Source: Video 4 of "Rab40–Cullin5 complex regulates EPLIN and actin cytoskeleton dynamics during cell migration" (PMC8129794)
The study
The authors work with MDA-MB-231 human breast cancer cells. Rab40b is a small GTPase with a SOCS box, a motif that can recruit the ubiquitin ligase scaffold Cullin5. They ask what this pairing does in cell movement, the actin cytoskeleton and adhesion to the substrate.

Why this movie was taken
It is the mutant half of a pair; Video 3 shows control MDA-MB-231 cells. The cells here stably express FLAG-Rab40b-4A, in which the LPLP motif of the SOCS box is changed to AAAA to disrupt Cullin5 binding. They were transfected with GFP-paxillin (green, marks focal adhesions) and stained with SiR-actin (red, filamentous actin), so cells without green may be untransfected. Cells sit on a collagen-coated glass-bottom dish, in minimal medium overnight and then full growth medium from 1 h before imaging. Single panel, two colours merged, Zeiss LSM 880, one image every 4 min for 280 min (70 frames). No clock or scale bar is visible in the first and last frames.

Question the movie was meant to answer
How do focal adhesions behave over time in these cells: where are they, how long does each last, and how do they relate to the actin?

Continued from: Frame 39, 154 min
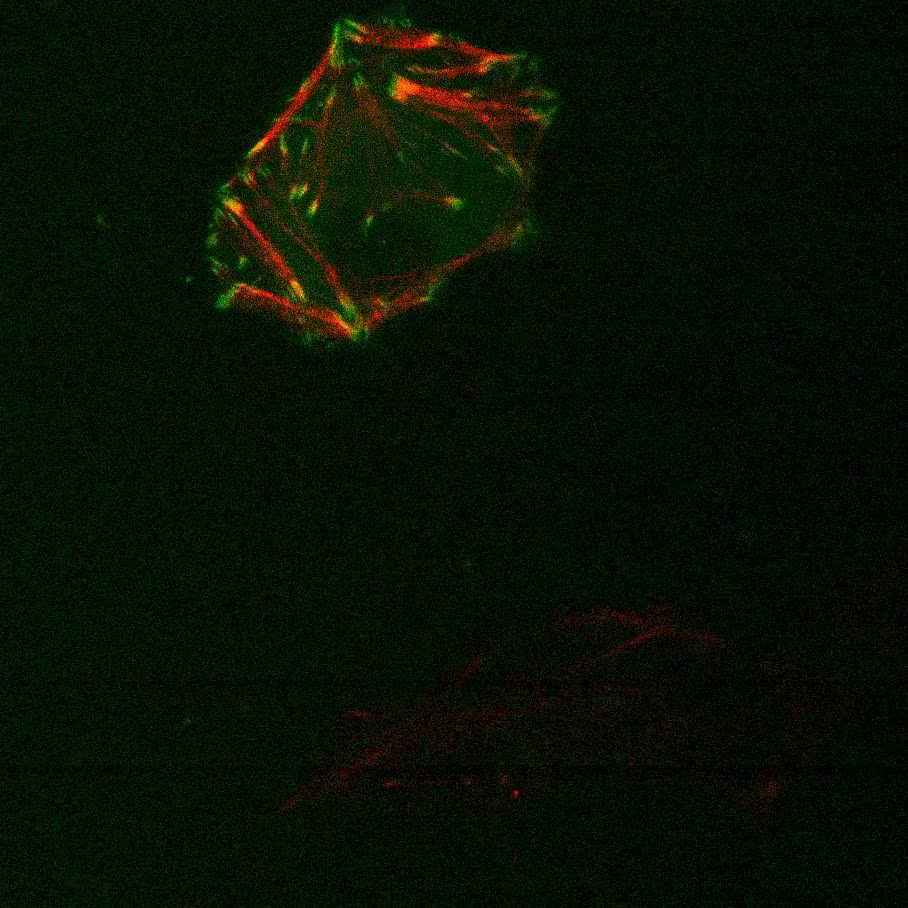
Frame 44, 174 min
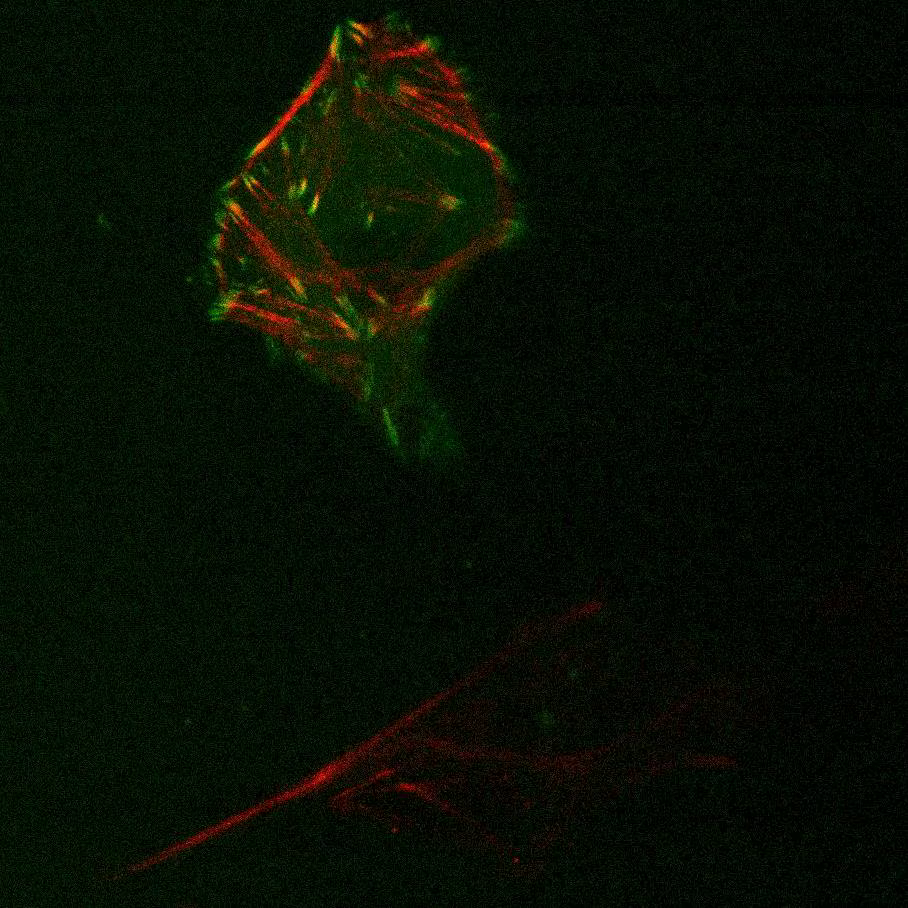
The cell is turning around: the tip I called the rear now sends out a protrusion toward the untransfected neighbour, while the opposite forward corner collapses. Faint paxillin beyond the tip at 158-162 min becomes a tapered extension by 166 min and widens by 174 min. It has little bundled actin, as expected of branched-actin protrusion. An elongated paxillin streak inside it holds its place from 170 to 174 min, probably a young adhesion gripping collagen. The stall was thus a pause before repolarisation, and the failed protrusion beside this tip may have been an earlier attempt.

From about 166 min the forward corner pulls in, losing its outer paxillin patches as its fibres merge into a curved edge cable, consistent with myosin-driven retraction. The large plaque nearby keeps shrinking.

The old tip's plaques stay near the new protrusion's root, and several inner plaques and the front lobe's fibre persist, so adhesion release remains local in this mutant cell.

The neighbour extends its tapered process far outward and gathers one long bundle along it.

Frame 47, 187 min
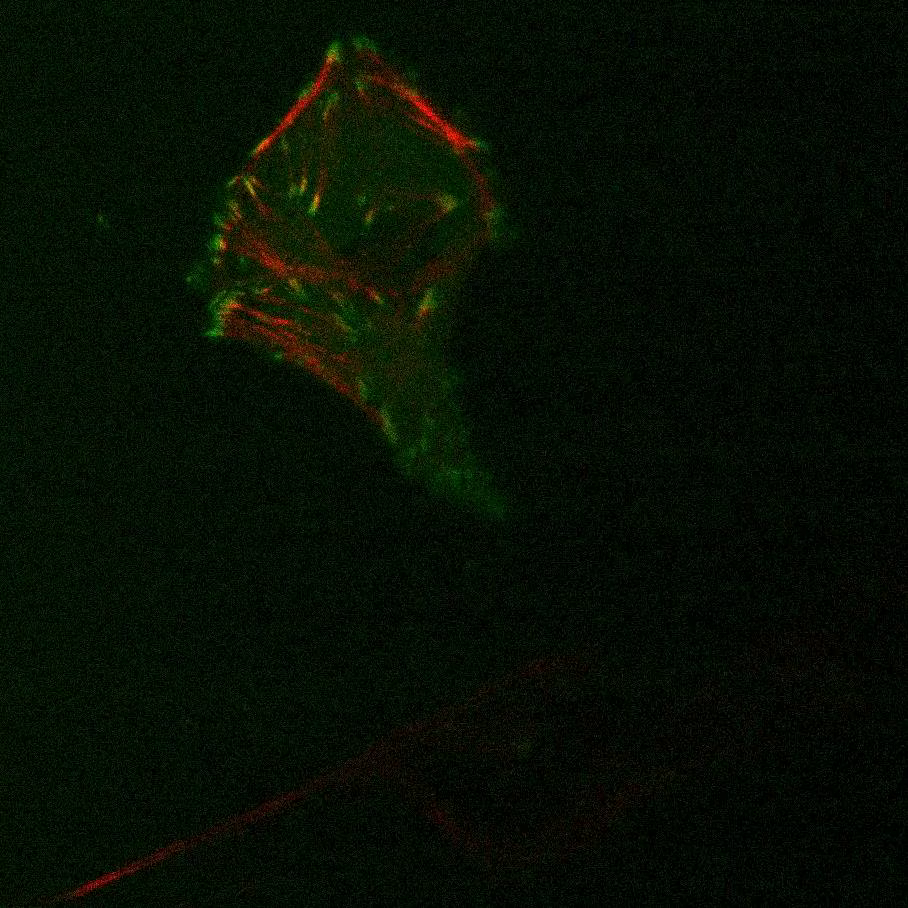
The cell commits to its new direction, and one young adhesion starts to bear load. The protrusion lengthens and broadens toward the untransfected neighbour, filled with diffuse paxillin and fine patches but little bundled actin. The paxillin streak inside it stays almost in place for about 17 minutes. From 183 min, actin running along the edge from the old front's corner reaches it, so this adhesion has probably coupled to contractile fibres.

Behind, the forward corner pulls in further. Its separate bundles merge into one straight edge cable and many of its outer paxillin patches disappear, consistent with myosin-driven retraction. The front lobe's fibre, which I noted as persistent, spreads into a curved band running past its inner plaque, which shrinks. Plaques near the protrusion's root also lose actin and fade, though overall dimming exaggerates this. Several central plaques hold still, giving the turning cell continued grip.

The neighbour's process reaches farther out, but its actin is faint by 187 min except near the tip.

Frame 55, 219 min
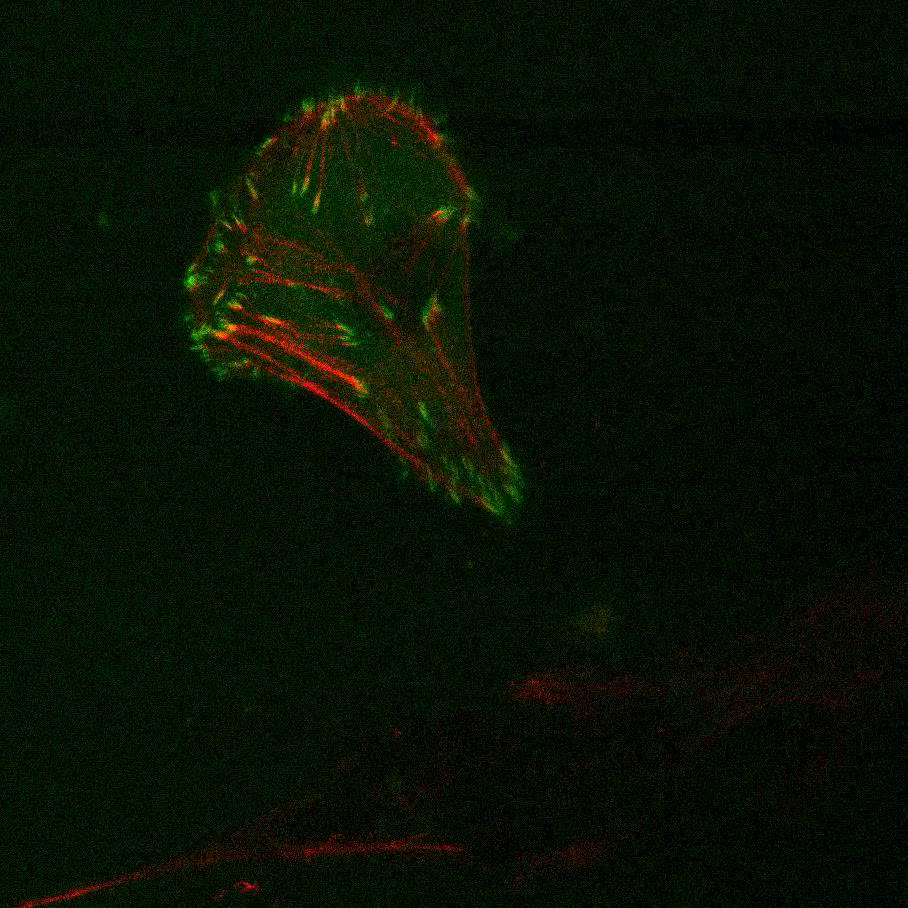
The cell turns its new protrusion from an extending sheet into an anchored, load-bearing arm, while its opposite end rounds up and draws in. The arm's tip barely advances after 187 min, so the commitment I described was not sustained extension. Instead, its diffuse paxillin resolves from about 191-195 min into discrete streaks aligned with its axis, and by 219 min actin fibres run down both edges to them. This sequence fits nascent adhesions coupling to actin and elongating under myosin tension, though sharper focus at 195 min helps reveal them.

At the opposite end, straight edge cables fragment and become a curved rim. Short paxillin streaks point outward along it as it moves inward, probably retracting against small adhesions. The old front's corner gains a small paxillin-rich fringe, so protrusion is not confined to the arm.

Several inner plaques stay put for these 32 minutes, and one on the far side of the arm's root gains a fibre into the arm. The old rear-tip plaque does not recover when focus sharpens, so its fading was genuine disassembly: the cell dismantles its former rear anchor as it loads a neighbouring adhesion in the new direction.

The untransfected neighbour gathers actin at a new edge facing this cell.

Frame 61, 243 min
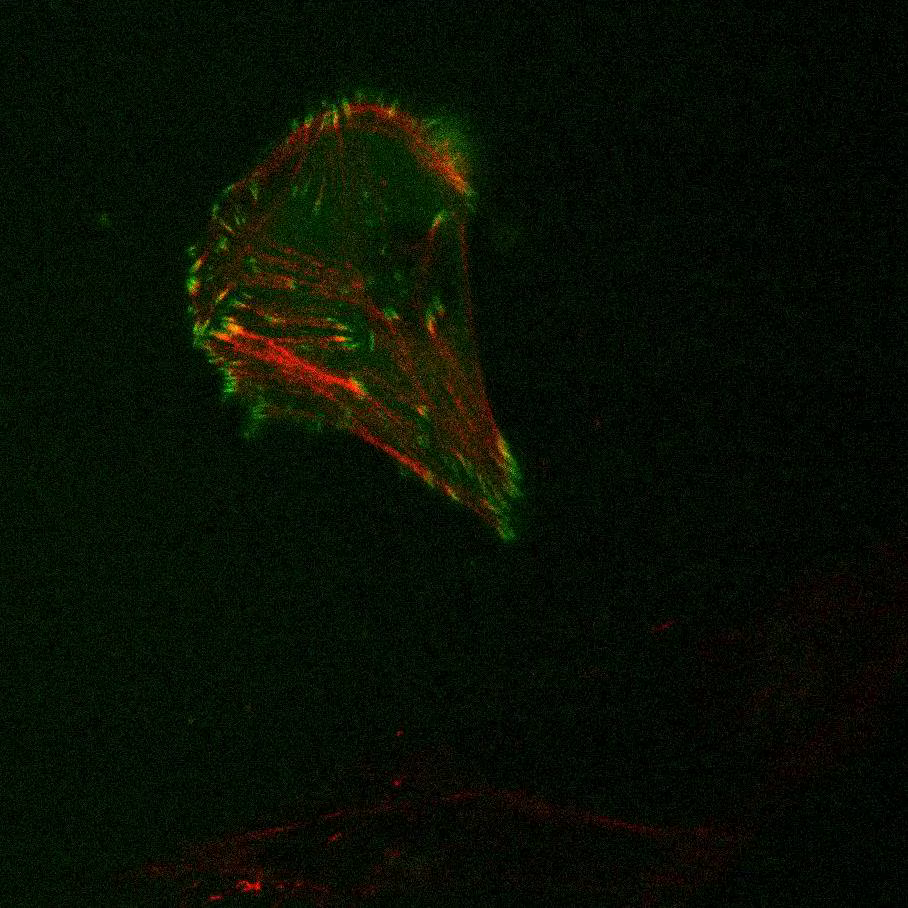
The cell reopens protrusion at sites other than the arm. From about 227 min the fringe at the old front's corner grows into a ruffled lobe with fine paxillin at its rim and little bundled actin, probably a branched-actin lamellipodium making nascent adhesions. The old edge cable now lies behind it and partly merges with the thick stress fibre, which broadens but stays capped by the same inner plaque. From about 235 min, hazy paxillin spreads beyond the rounded rim's flank as actin thickens there. Its blur suggests a ruffle lifted off the collagen more than new adhesion.

The arm's tip gains slightly by 227 min, then stalls, keeping paxillin mainly along its edges. Under the rounded end, several fibres thin and the inner plaques they ended on dim, again linking lost load with disassembly. Other inner plaques hold throughout, so turnover remains local.

The untransfected neighbour withdraws the edge it had gathered facing this cell, leaving a thin, lower actin arc by 243 min.

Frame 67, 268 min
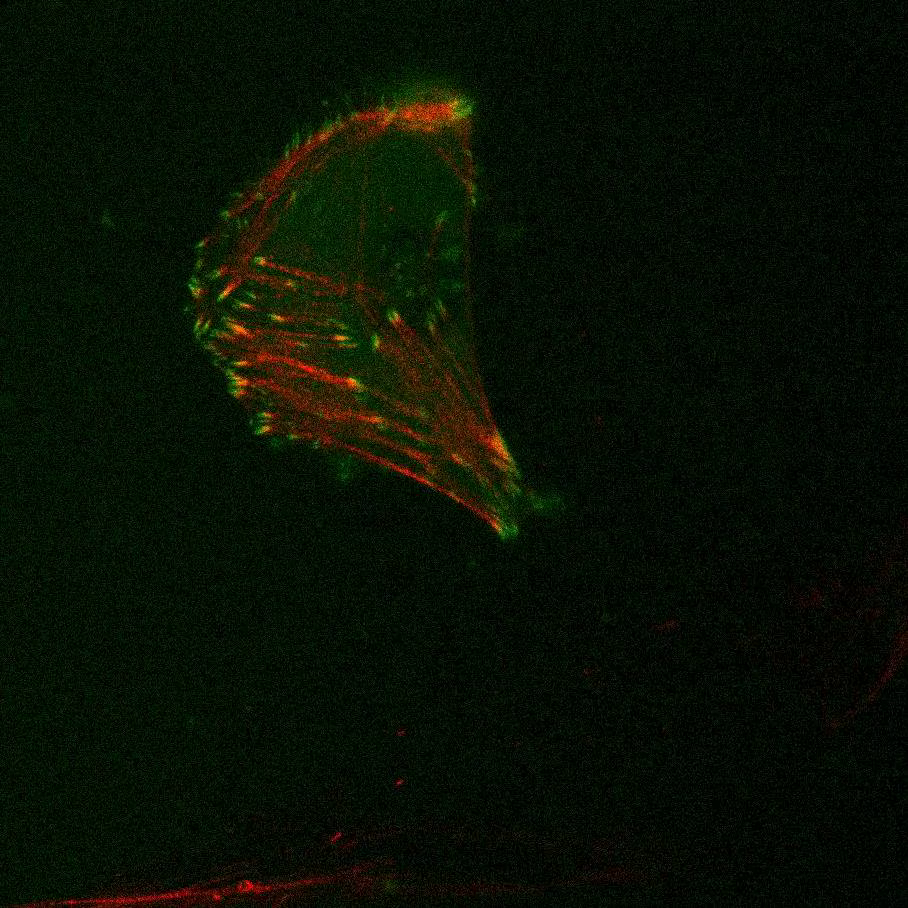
The cell turns the lobe at the old front's corner from ruffling edge into a gripping one. By 248-256 min its fine rim paxillin has gathered into compact patches; by 268 min these cap new actin fibres running back toward the arm. The thick stress fibre thins as this parallel array forms, but its inner plaque still holds, so load is probably being shared among more adhesions under myosin tension.

At the rounded end, the hazy ruffle extends into a sharp corner, and its diffuse actin condenses into a dense band ending at distinct paxillin by 268 min. My lifted-ruffle reading therefore needs amending: part of it probably touched down and adhered. The inner plaques beneath that end largely vanish with their fibres, while a central plaque gains a fan of fibres into the arm.

The arm's tip stays put, but faint paxillin spreads from its side from 256 min, probably fresh protrusion, and a smaller faint patch appears on the concave edge between arm and lobe. Untransfected actin below now lies in two separate pieces, a low bundle and a cell withdrawing to the far side, so what I treated as one neighbour is probably two cells.

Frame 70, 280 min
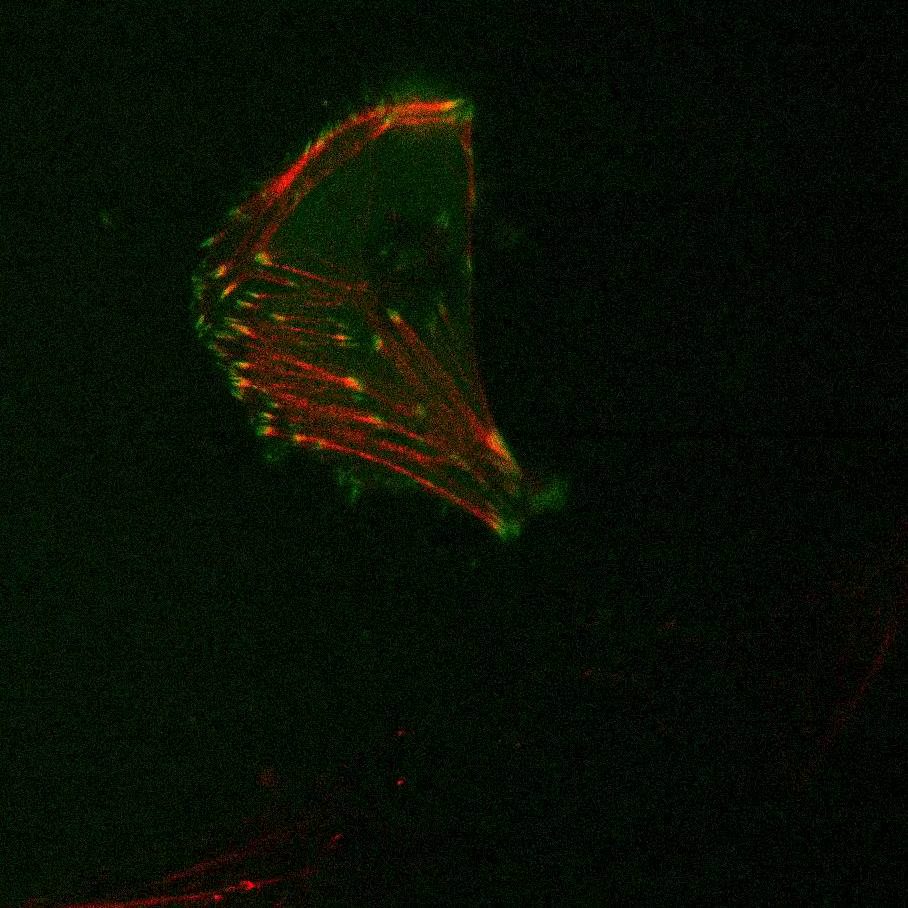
The cell tightens its existing contractile framework while testing new ground from the arm. At the rounded end, the dense actin band resolves into narrow cables that end at the sharp corner's paxillin, and actin along the flank gathers into a compact knot by 276-280 min. As the short outward paxillin streaks there become sparser and the flank draws in slightly, myosin II is probably bundling loose actin as weak adhesions release. A cable also strengthens along the concave edge below the corner.

The lobe's compact adhesions and the inner plaques at the other ends of their fibres stay put, so this array remains anchored. The arm's tip does not advance. Faint paxillin instead spreads from the arm's side and in small patches along the concave edge between arm and lobe, with little bundled actin, consistent with thin protrusion.

The low untransfected bundle shortens and splits. The movie ends with lasting inner plaques, shifting edge adhesions and no settled front; only comparison with the control can tie this mixture to lost Cullin5 binding.

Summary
The cell grips collagen through integrin adhesions, marked here by paxillin, and pulls on them with actin bundles, presumably through myosin II. Moving requires new adhesions at protrusions and release of old ones. At 0 min plaques ring a polygonal cell without a clear front. By 37 min one broad front advances while the opposite side retreats. Between 69 and 118 min the rear draws in: outer adhesions disappear, the former tip plaque slides and fades, and a nearly stationary inner plaque becomes the new tip. Advance stalls by 154 min as actin gathers into cables. From 158 min the old rear sends out a protrusion, and by 219 min this is an arm with paxillin streaks joined to actin. A lobe at the old front's corner then adheres (227-268 min). By 280 min a dense fibre array links lobe and arm, faint protrusion continues around the arm, and no stable front has formed.

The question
This movie answers largely for one cell. Adhesions lie along the edge, in protrusions and well inside the cell throughout. Lifetimes span more than tenfold: fringe patches last about 8 min and the arm's streak at least 17 min, but inner plaques last hours. One near the retreating flank can be followed from 0 min until it fades after about 260 min, creeping slowly; the plaque that becomes the new rear tip persists from 0 to about 185 min, and another from about 85 to 255 min. Exchange between adjacent plaques cannot be excluded at one frame per 4 min, and focus resets about every 24 min, so sudden brightening at those frames is not growth. Large plaques usually cap stress fibres, whereas paxillin in new protrusions has little bundled actin until some patches join fibres (187-219 and 248-268 min). Coupling is reversible: the longest-lived plaque loses its actin at about 77-93 min and regains it from 97 min. In the control movie, bright plaques hug the margin: typically 1-7% of plaque area lies deeper than a quarter of the cell's equivalent radius, against about a quarter here. That fits an effect of lost Cullin5 binding on adhesion position, and Rab40c, a related Cullin5 partner, regulates adhesion number, size and distribution in these cells [PMC9070665]. But it is one cell each, and the control cell touches a neighbour.

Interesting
First, the retreating cell passes its rear grip to an inner plaque while the loaded tip plaque slides (81-118 min). Adhesion strength may differ locally, beyond simple load. I am fairly sure of the handover but unsure of its cause. Traction force microscopy with paxillin, plus a vinculin tension sensor, could test it.

Second, the old rear becomes a protrusion after the stall (158-187 min), toward an untransfected neighbour. The reversal is clear; attraction to the neighbour is speculative. Rac and RhoA biosensors could show whether signalling switches first, and isolated cells or patterned neighbours could test the direction.

Third, the cell ends divided: dense fibres span the lobe and arm, while the rounded end has edge cables around an interior with few fibres or plaques (280 min). Local adhesion loss may allow this, or the nucleus or a raised membrane may explain it. I am moderately sure it is real. Z-stacks with TIRF and nuclear labelling would help.

